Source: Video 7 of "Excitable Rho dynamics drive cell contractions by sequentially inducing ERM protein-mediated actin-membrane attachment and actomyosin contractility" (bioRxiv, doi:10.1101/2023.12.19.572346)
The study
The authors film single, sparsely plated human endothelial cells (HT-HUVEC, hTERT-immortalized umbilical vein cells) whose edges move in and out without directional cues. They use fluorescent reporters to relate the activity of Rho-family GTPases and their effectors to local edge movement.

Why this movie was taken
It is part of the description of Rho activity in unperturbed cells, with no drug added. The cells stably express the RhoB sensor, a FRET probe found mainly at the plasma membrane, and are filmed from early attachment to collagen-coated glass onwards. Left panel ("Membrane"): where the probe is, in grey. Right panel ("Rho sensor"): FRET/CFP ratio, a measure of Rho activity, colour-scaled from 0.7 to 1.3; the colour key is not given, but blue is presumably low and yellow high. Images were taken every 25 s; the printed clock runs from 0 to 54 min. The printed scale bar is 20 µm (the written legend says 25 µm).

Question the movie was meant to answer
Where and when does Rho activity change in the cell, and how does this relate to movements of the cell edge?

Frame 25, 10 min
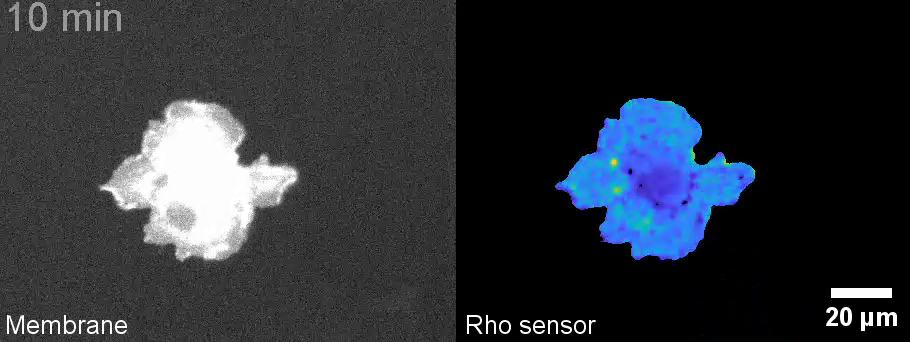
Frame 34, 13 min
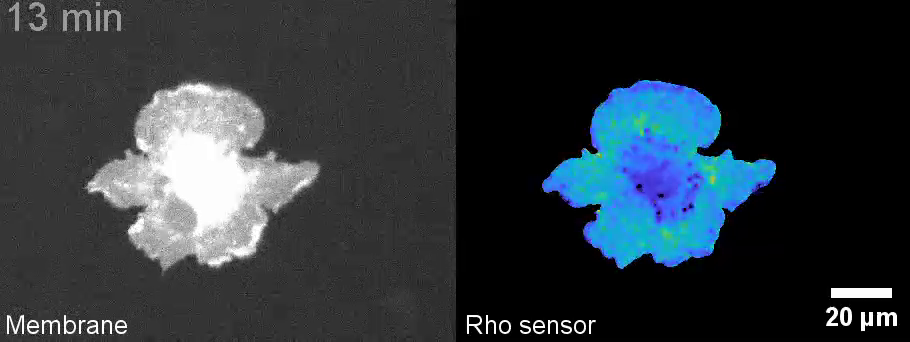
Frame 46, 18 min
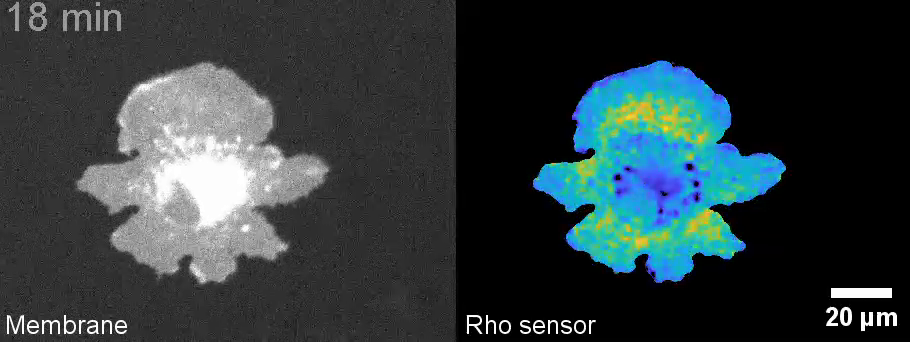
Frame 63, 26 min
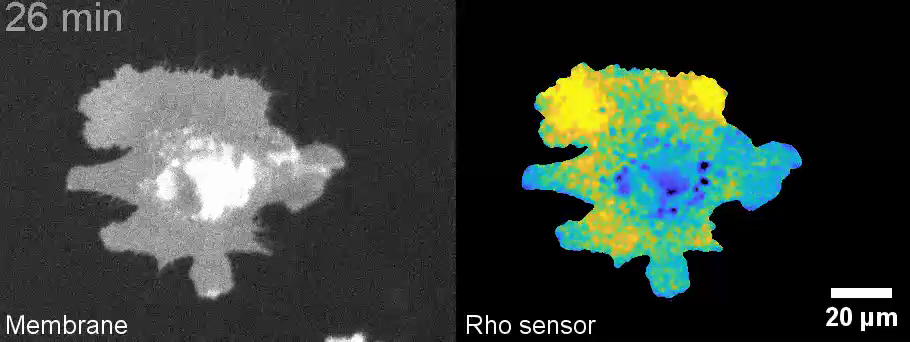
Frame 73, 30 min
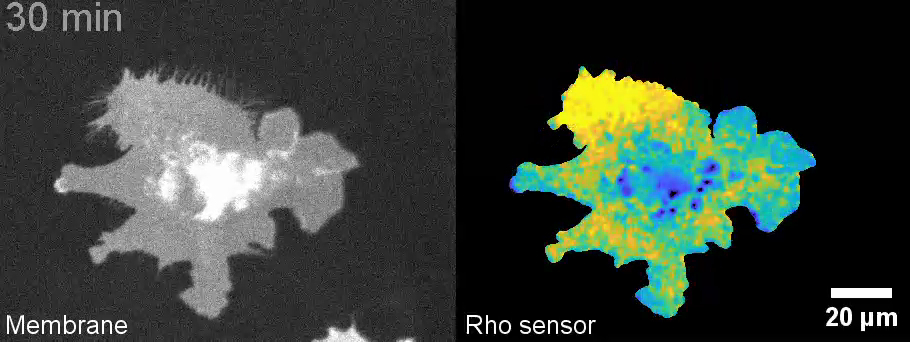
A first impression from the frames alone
Rho activity appears inside the lamella and spreads outward to a still-advancing edge before it retracts. Patches of high ratio at the fan's base (about 15 min) merge into a band more than 10 µm behind the tip (18 min). The band widens outward and reaches the margin at about 22-23 min, when advance stops. The far flank turns high while still gaining ground and reverses nearly 2 min later. The broadened arm shows a similar base-to-edge order. Lamellar actin is known to flow inward, so passive transport would carry the signal the other way. Inference: self-amplifying activation, or adhesions maturing outward, builds the contractile zone before the edge turns. The background does not predict that Rho starts in the interior.

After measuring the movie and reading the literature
Rho switches on inside before edge retracts
In one broad protrusion of one spreading endothelial cell, the contraction signal Rho rises first more than about 8 µm behind the edge and reaches the edge around or shortly before it pulls back, as the source paper itself says and shows for this very movie.

In one broad upper protrusion of one freshly attached endothelial cell, the contraction regulator Rho rises inside before the edge pulls back. Between 12.5 and 18.8 min the ratio 8-13 µm behind the edge gained 0.12-0.14, while the outer 4 µm stayed flat; the outer 2 µm then climbed from 0.86 to 1.15 by 22 min. The edge's half-rise came before its turning point on 5 of 6 rays through this fan, and 0.8 min after it on the sixth.

Several measurements narrow the claim. The outer 8 µm switches on nearly together on 6 of 6 rays. At 16 µm the half-rise leads on 6 of 6, but by steepest rise 12 µm leads clearly on only 2 of 6. The deepest windows start over the dark cell body, which exaggerates their early rise. On the flanks the high zone arrives sideways, at 5-6 µm/min; the outward fit in the middle is poor. The "nearly 2 min" flank lead holds on 1 of 3 rays. The broadened arm does not show the sequence: its depths rise in parallel and jump together, and three other arm comparisons also rise in parallel from tip to base. The observation is therefore only partly confirmed.

Probe thickness does not explain the fan: intensity is nearly flat while the ratio climbs. Slow global drift may contribute elsewhere, but not to a flat rim beside a rising interior.

Repetition is mostly untestable. Of 13 RhoB events in four movies, 2 could be scored deeper than 10 µm; both are from this movie and both lead. Within 10 µm, 0 of 26 comparisons lead by more than half a minute. A DORA-RhoA movie leads in 2 of 2 small events. In Videos 4, 5 and 8 the edge's half-rise even falls after the turn.

What is seen is an order in space and time. Its cause is untested: no flow, myosin, adhesion or GEF perturbation is available for this cell. A self-amplifying zone expanding outward is my favoured inference (about 50%); a slow interior rise followed by a separate edge pulse is close behind.

The finding is in the source. The text says activity "propagated from the cell interior towards the cell edge before retraction onset", citing this movie; Fig. 3b shows this flank, and Fig. 3d and the Discussion offer positive feedback and adhesion-linked exchange factors. The published version repeats the sentence. What I did not find there is a measured lead deeper than 8 µm: Supplementary Fig. 2c stops at 8.13 µm, with overlapping curves. That remainder rests on one fan.

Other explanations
1) Two processes: a slow interior or cell-wide rise during spreading, then a separate near-synchronous pulse over the outer ~8 µm at reversal. For: two-phase left-flank traces, parallel rise in 3 of 3 arms, synchronous outer bands, Supp. Fig. 2c overlap (whose windows may be nested). Against: continuous lateral arrival on the left flank. About 35-40%.
2) Rim held low while protruding (Rac-linked inhibition), released when protrusion stops. For: rim low while advancing; Rac high in protrusions (Fig. 2a; V2, 1 event). Compatible with either view; untested in the same cell.
3) Thickness, background or edge-division artefact: fan intensity is flat (about 158-182 grey levels), correlation with ratio -0.05 to 0.27, while ratio rises 0.2-0.3. Below 5% as main cause; it may darken the thin rim.
4) Global drift or bleaching: the cell median rises 0.81 to 1.10 and 3 of 3 arms rise nearly in parallel, so it may contribute; it does not explain the flat outer 4 µm of the fan beside +0.12 to +0.14 at 8-13 µm.
5) Inward carriage by actin flow: opposite to the signal; flow not measured.

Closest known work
Nearest: PMC11378911 (passages opened), the published version of the source (Sci Adv 2024): same sentence, figure and movie (S8). Left as new: only a per-depth measurement beyond 8 µm, from one fan.
PMC8942371 (passages opened): RhoA-GTP mapped at 1-10 µm depth around retraction onset in HT1080; high RhoA-GTP before retraction onset. Differs: ±2 min window, other cell type; passages read state no interior-first order.
PMC10724141 (passages opened): Rac in protrusions, then Rho in retraction, via Arhgef11/12; no interior-to-edge order in the passages read.
PMC4766498 (passages opened): drug-pulsed REF52 cells; stress-fibre array reinforces about 10 µm from the edge at stalling. Cytoskeletal parallel only.
PMC7710677 and PMC7380942: abstracts only; GEF-H1 amplification of Rho pulses; propagating Rho GTPase waves.

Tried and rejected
First decoding removed green-yellow pixels as "white text" (replaced by). A check returned nothing; replaced by checks. A fixed threshold overstates the lead because the interior baseline is higher. Own-range half-rise removes offset but not the dark cell body under the deepest windows, and steepest-rise timing agrees less well; both are reported. An earlier statement that arm tips stay low while bases rise was too strong: the rises are nearly parallel, so it was withdrawn. Saturation: at most about 0.2% of pixels up to frame 56 at sampled frames, about 7% at frame 66, so late flank peaks are clipped. No repeated frames. Frame 80 shows a second cell as a yellow flash outside the analysed sectors.

